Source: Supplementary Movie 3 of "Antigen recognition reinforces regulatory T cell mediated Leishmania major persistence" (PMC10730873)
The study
The authors use mice whose CD4+ T cells carry a receptor for the parasite peptide PEPCK ("PEG" mice) to study effector Th1 cells and regulatory T cells (Tregs) during infection, in culture and in mouse skin.

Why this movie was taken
To watch the three cell types together in a 3D collagen gel. Mouse bone marrow-derived macrophages (BMM) infected with L. major are blue (CMAC dye), PEG Th1 cells red (CMTMR) and Tregs green (CMFDA). One condition has Tregs from wild-type mice ("Control Tregs"), the other Tregs from PEG mice ("PEG Tregs"); a label names the condition. The two are separate recordings, shown one after the other. The recording is at left, a drawing of the set-up at right. Yellow arrows were added by the authors; the text does not say what they mark. Two-photon maximum projections of 12 planes 4 µm apart; methods give one stack every 15 s. Clock appears to be h:min:s. Scale bar in the frames 20 µm.

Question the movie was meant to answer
How do Th1 cells, Tregs and infected macrophages move and touch one another, and does this depend on which Tregs are present?

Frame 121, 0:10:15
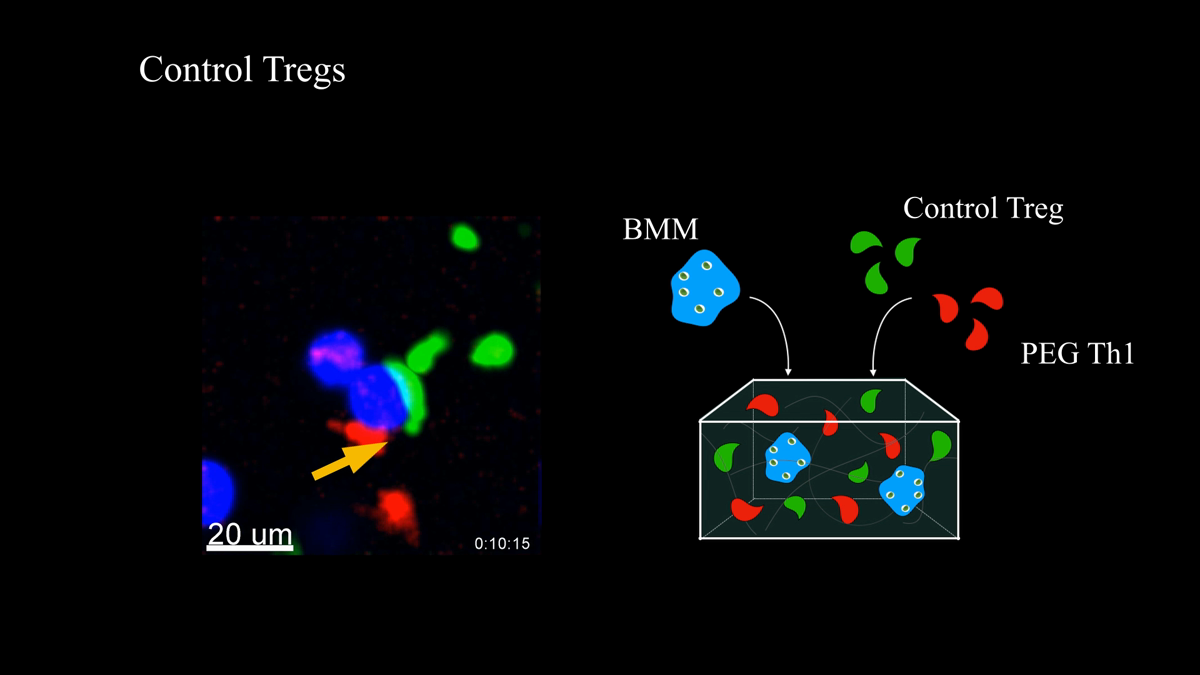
Three cell types share a collagen gel that T cells can crawl through. Macrophages carrying L. major can load the parasite peptide PEPCK onto MHC class II. A PEG Th1 cell whose receptor recognises it would be expected to slow, hold on and build a synapse; in other work, IFN-γ from such cells drives macrophages to make nitric oxide and kill parasites. Tregs can restrain this, for instance by occupying the antigen-presenting surface, stripping costimulatory ligands through CTLA-4, or releasing IL-10. Control Tregs have mixed receptors, so few should recognise PEPCK; comparing them with PEG Tregs asks whether shared antigen specificity changes who holds the macrophage.

At 10 min, one macrophage, pressed against a second, already engages both T cell types. A Th1 cell abuts it with a process extended, while a Treg is flattened into a crescent along another side, its dye overlapping the macrophage's, though a projection can mimic contact. So a control Treg can apparently spread on a macrophage without excluding the Th1 cell. Integrin adhesion or self-peptide recognition could probably explain this. A second, elongated Treg touches the crescent-shaped one, and another Th1 cell, with ragged protrusions, lies free. One frame cannot show whether these contacts are stable or passing.

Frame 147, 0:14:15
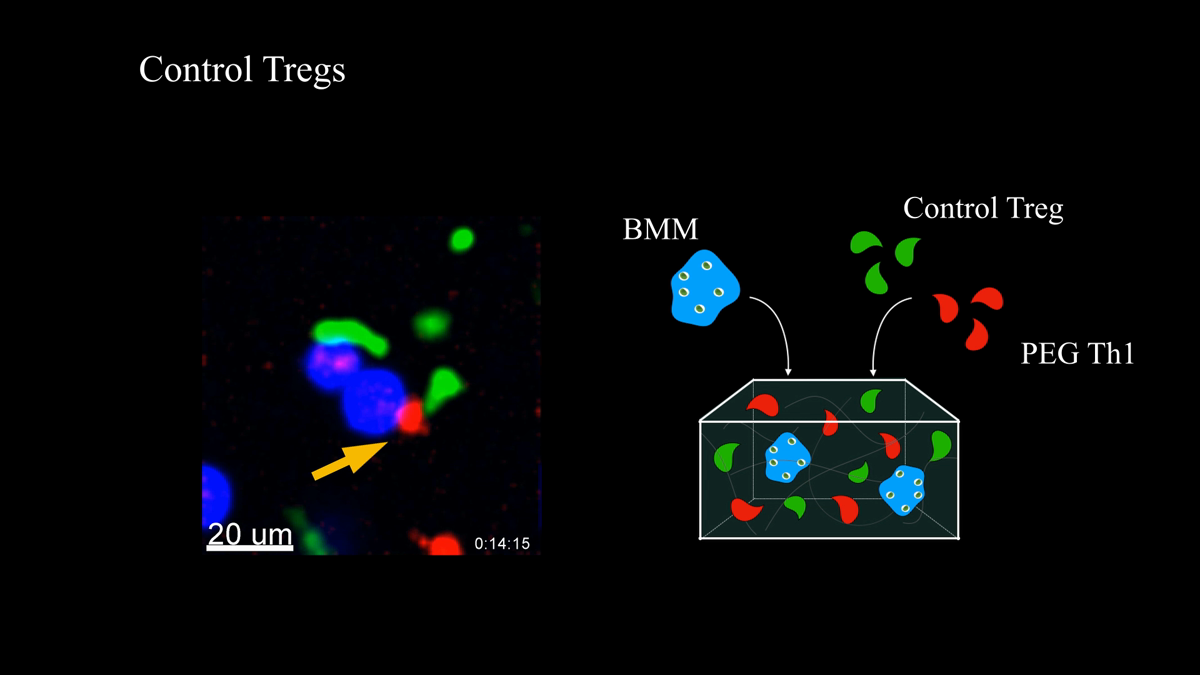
The Treg's grip on the first macrophage proves transient, while the Th1 cell keeps its hold. Over 4 min the flattened Treg crawls along the macrophage into the cleft between the two macrophages, pauses there for about a minute, then leaves the first and spreads over the second. This favours integrin-supported scanning over a fixed, antigen-driven synapse, though weak self-peptide recognition remains possible.

The Th1 cell slides around the same macrophage into the side the Treg is vacating. From about 12 min it stays near one spot, first elongated with a trailing process, then compact against the macrophage. Such a change from a moving contact to an arrested one would fit PEPCK recognition, in which receptor signalling can restrain crawling, but two minutes of slowing cannot prove it.

The second Treg separates from the first and ends with a narrow process beside the Th1 cell, perhaps touching it. The free Th1 cell crawls away, so the gel permits movement and the bound cell's persistence probably reflects adhesion.

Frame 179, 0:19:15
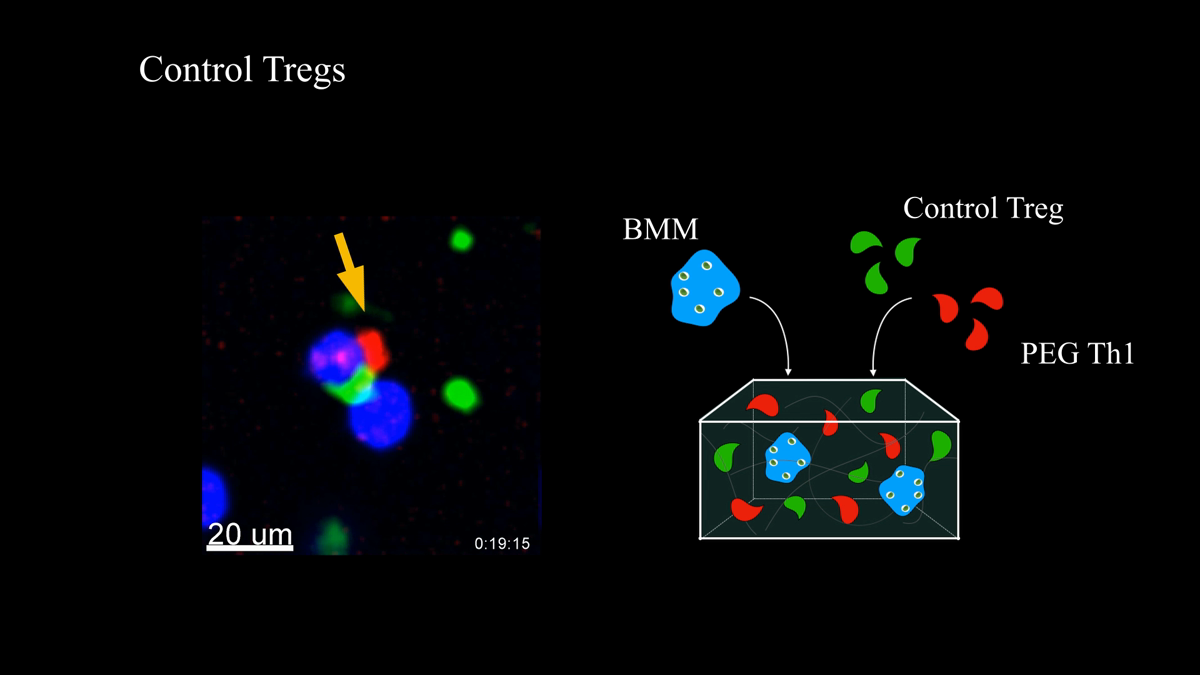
The Th1 cell resumes crawling without leaving the macrophage pair, so the arrest suggested earlier was only a pause. By 15 to 16 min its dye overlaps the first macrophage's, as if it is passing over or under it. It reaches the cleft at about 16:45, stretches through, and by 19:15 sits compact against the second macrophage, with little or no contact left with the first. This resembles a kinapse, a moving contact through which T cells in other systems can still receive receptor signals. Peptide display too weak to enforce a stop, or adhesion alone, could also explain it.

The control Treg moves similarly, sweeping around the far side of the second macrophage and entering the cleft as the Th1 cell clears it. It now touches both macrophages in projection and perhaps the Th1 cell. Both cells can therefore share one macrophage, with no clear sign of the Treg displacing the Th1 cell. The other Treg has drawn back from the Th1 cell and stays nearby, so any contact there was brief.

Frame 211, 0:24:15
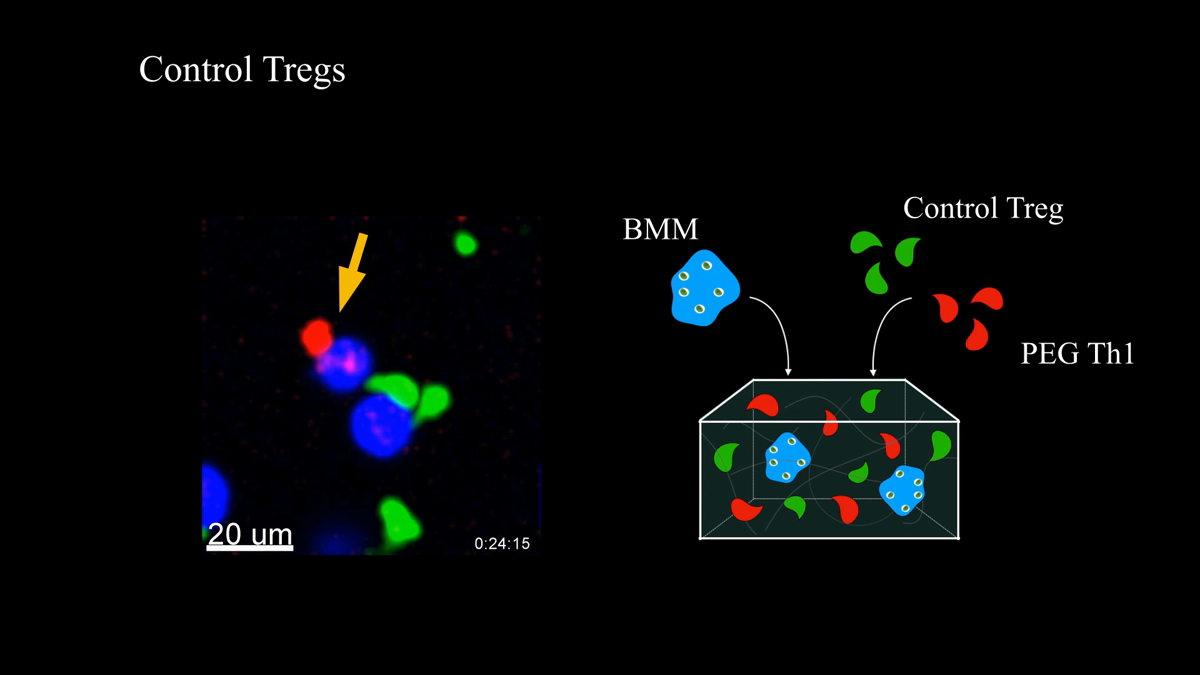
The Th1 cell keeps crawling on one macrophage, again as a moving contact. Between 20:00 and 22:30 it travels over the second macrophage to the side away from the Treg, stretched thin with a trailing process at 21:00. It then rounds up and stays near that spot to 24:15, touching over a narrow edge. The last such pause ended in renewed crawling, so this is not yet a stable synapse.

The control Treg goes the other way. It spreads from the cleft over the first macrophage and slides round its flank, trailing a tail toward the second. A Treg that lay free nearby extends a process at about 22:30, touches the first Treg by 23:30, and then has its process against the same macrophage. Shared adhesion or chemokine cues could probably bring them together, but so could chance.

The T cells thus now occupy different macrophages. The Treg may have crowded the Th1 cell out of the cleft, but independent scanning explains their parting equally well.

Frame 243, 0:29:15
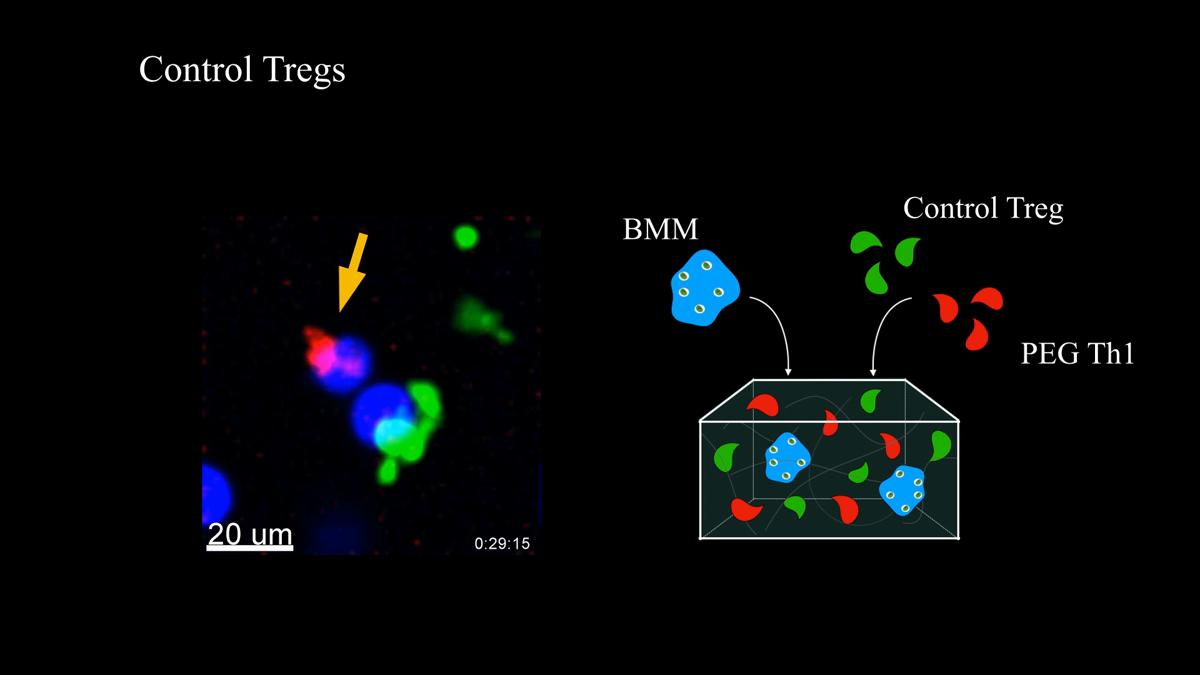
The Th1 cell now holds one side of the second macrophage, giving stronger evidence of a sustained contact than its earlier pauses. It has stayed in that area for nearly 7 min without being rigidly arrested: it elongates from 26:00, puts out lobes by 27:30, then flattens against the macrophage, trailing a ragged process. At 29:15 its dye overlaps more of the macrophage, beyond the internal patches already present. Local PEPCK recognition could probably keep it there while its actin cortex remains active, but integrin adhesion alone could too.

Control Tregs meanwhile gather on the first macrophage. A third crawls in through the gel, reaches it at about 26:45 to 27:30 and merges in projection with one of the two residents, which had extended a process outward. By 29:15 the group wraps its flank and far end. Another Treg passes by without joining, so recruitment is not universal. No Treg clearly touches the Th1 cell, so this contact persists without visible Treg competition.

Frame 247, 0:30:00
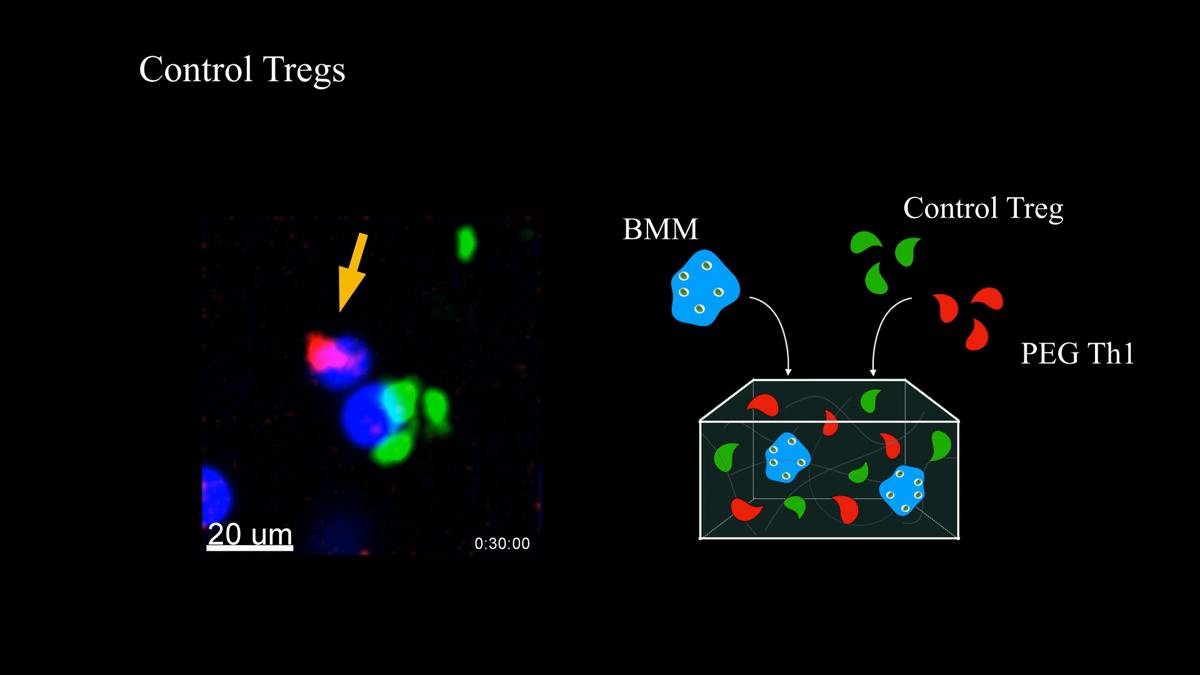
The control Tregs are trading places on the first macrophage, which argues against any of them having formed a fixed synapse there. Within 45 s the crowded group resolves into three cells. The Treg overlapping the macrophage slides several micrometres along its flank, toward the cleft. A second draws in its outward lobe and flattens into a crescent at the far end. The third, previously on the flank, ends up outside the sliding cell, separated from the macrophage by a thin gap in projection. The slider may have nudged it off, but it could equally have let go by itself. The macrophage thus stays covered while its occupants change places, probably through integrin-based scanning.

The Th1 cell, in contrast, keeps its place on the second macrophage. It pulls in its ragged process and spreads further across the macrophage in projection, which would fit a tightening contact, though it has gone compact before and then moved on. Still no Treg reaches it. The passing Treg fades, probably leaving the imaged depth.

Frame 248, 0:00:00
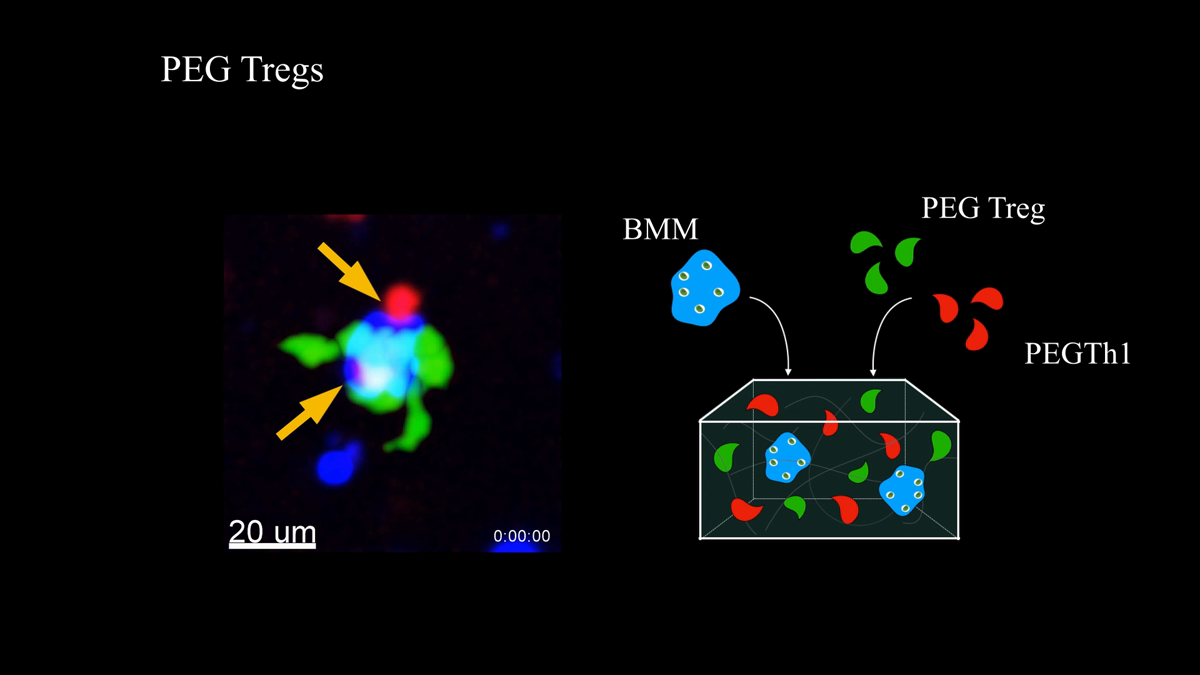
This is a new recording, so the change is between experiments and not something the earlier cells did. PEG Tregs already crowd one macrophage: at least four surround or overlie it, and their dye covers most of its projected area, far more than the control Tregs covered at any point. Shared PEPCK recognition could probably recruit and hold them there, with integrins adding Treg-Treg adhesion. The cluster formed before this frame, however, so its history and stability are unknown, and a chosen field may not be typical.

The Th1 cells are not fully excluded. One sits round on the macrophage's exposed edge, touching over a narrow area, as if barely spread. A second probably lies within the cluster, where all three dyes overlap beside a Th1-dye patch, though dye taken up by the macrophage could contribute. Tregs may therefore be limiting access to peptide-MHC. A smaller macrophage nearby has no T cells, so crowding is selective or simply chance.

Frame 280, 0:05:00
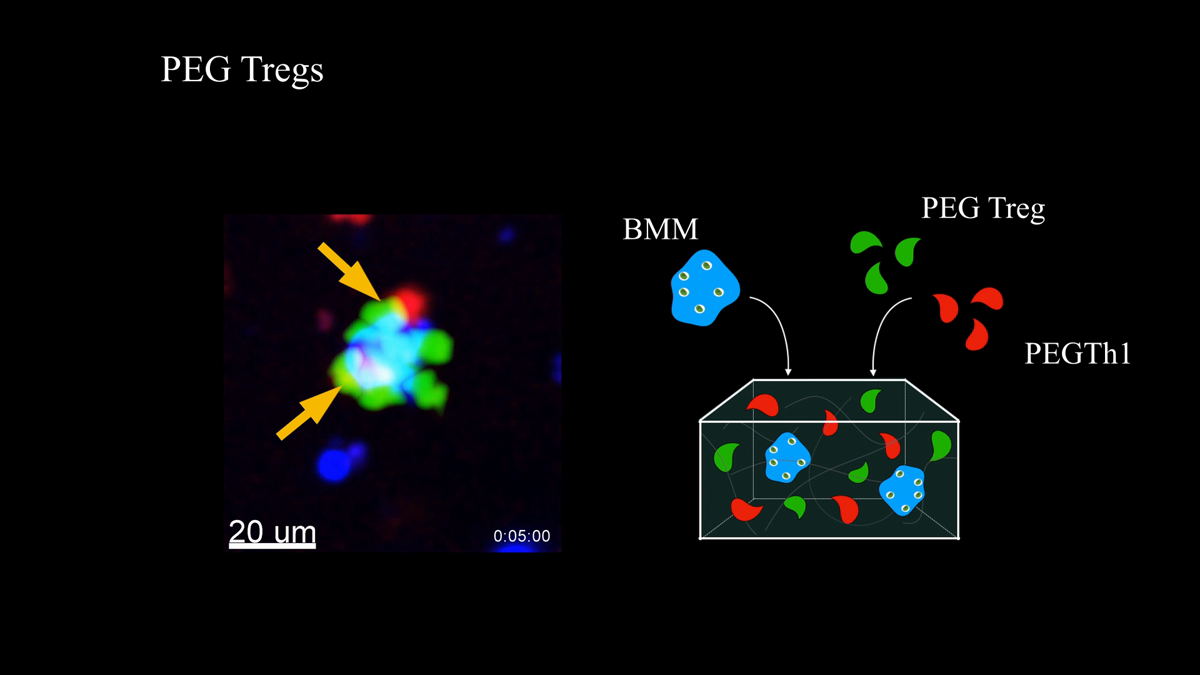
The PEG Tregs close in on this macrophage and begin to occupy the site where the Th1 cell holds it. The Treg stretched away from one flank pulls in against the cluster by 1:30. Another detaches by 0:45, yet stays nearby and is back against the cluster by 4:00 to 5:00, so release need not mean departure. Antigen recognition could probably draw it back, as could adhesion or chance.

From about 2:30, a Treg slides up to the round Th1 cell. By 4:00 their dyes overlap across the Th1-macrophage junction, and by 5:00 the Treg lies mostly on the other side, still against the Th1 cell. The Treg is probably squeezing through that contact, which could limit peptide-MHC access, though it might be passing above or below. The Th1 cell scarcely moves, so it is not displaced.

The Th1-dye patch inside the cluster keeps changing shape, and by 5:00 Th1 dye also overlaps a Treg at the adjacent edge. This favours a live, enclosed Th1 cell over dye uptake, without proving it.

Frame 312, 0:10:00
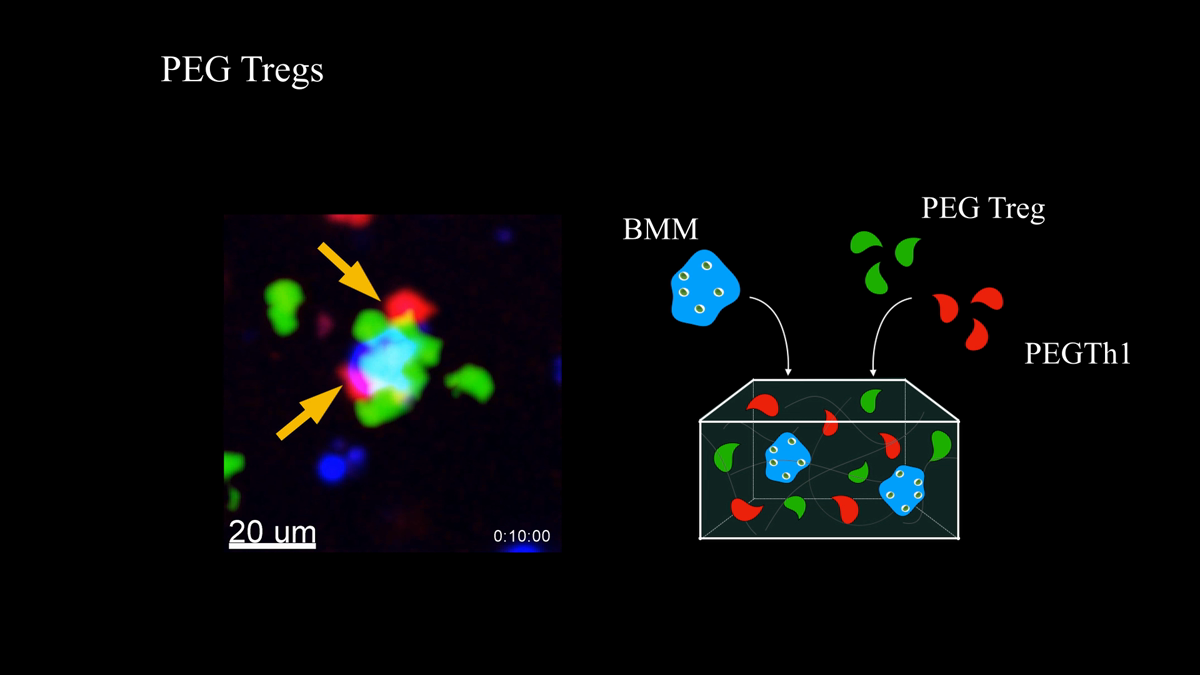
The macrophage draws back from the round Th1 cell while two PEG Tregs let go, so this contact narrows largely from the macrophage's side. The macrophage's dye footprint falls from about 300 to 225 µm² and its edge recedes about 3 µm, whereas the Th1 cell hardly moves. Their overlap is gone by about 9:30, with a thin piece of macrophage remaining at the Th1 cell's base. The macrophage could probably be rounding up or being pulled by crawling T cells, though moving partly out of the imaged depth is possible.

The Treg that had worked through this contact is free by 7:30. On the opposite flank, another draws out a tail from about 7:30 and is clear by 9:00, so shared specificity does not lock every Treg in place. At 9:00 to 10:00 Treg dye again overlaps the round Th1 cell's base, where a Treg may be filling space the macrophage gives up or wedging in.

As a Treg at the macrophage's edge shifts round it, the enclosed Th1 cell comes into view by 9:00 and lies flattened along the macrophage at 10:00. This strongly favours a real Th1 cell over dye uptake. Its persistence would fit PEPCK recognition, though adhesion could also hold it.

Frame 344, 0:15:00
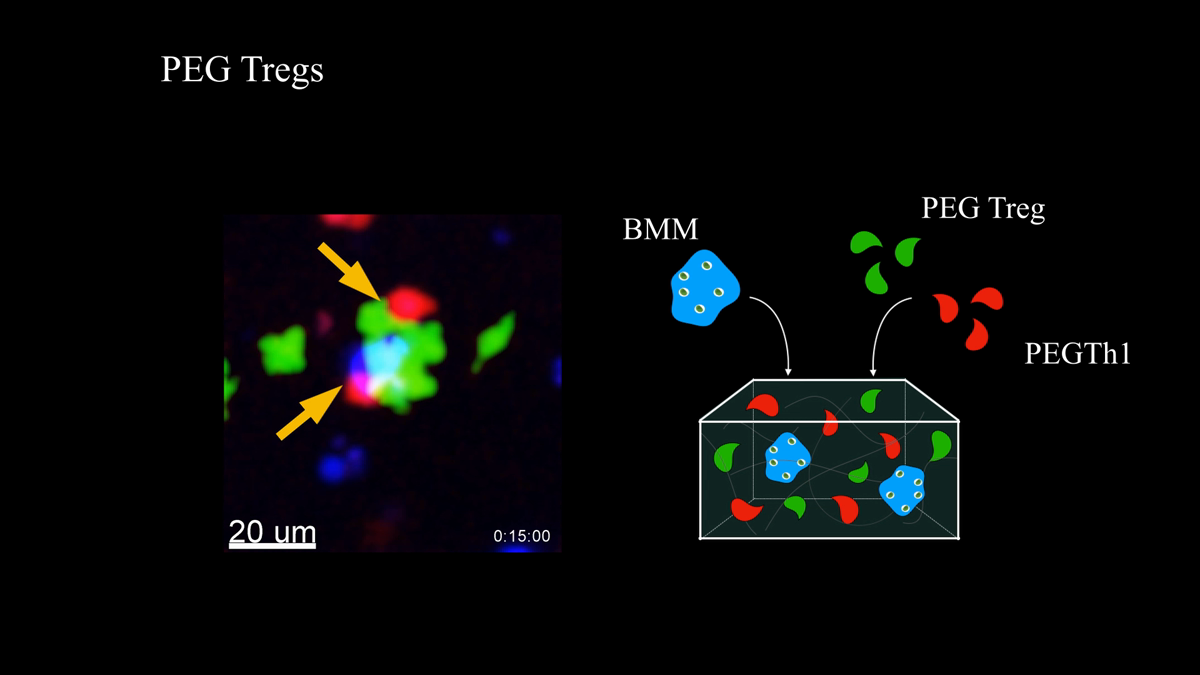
The gap beneath the round Th1 cell widens as the macrophage withdraws further and PEG Tregs spread into the space. Treg dye leaves this site by 10:45, exposing a little macrophage. From 12:30 to 13:15 the neighbouring Treg broadens beneath the Th1 cell while the macrophage's edge recedes another 2 µm or so and the thin piece at the Th1 cell's base disappears. By 15:00 about 3 µm separates Th1 cell and macrophage in projection, and Tregs line nearly all of it. The two changes coincide, so Tregs may be wedging in or merely filling space left by the macrophage. The Th1 cell hardly moves, so Treg adhesion might now partly hold it.

The other Th1 cell still overlaps the macrophage broadly but is not fixed. After lying along the exposed flank to 12:30, it slides about 3 µm and rounds toward the Tregs, baring macrophage surface behind it. This fits a moving contact, with or without PEPCK signalling.

Meanwhile, Tregs on the opposite flank form a continuous lobed band. The two released Tregs crawl nearby without rejoining and no newcomer joins. The cluster's Treg area changes little while the macrophage's footprint falls to about 170 µm², so rearranging residents and a shrinking target together keep most of it covered.

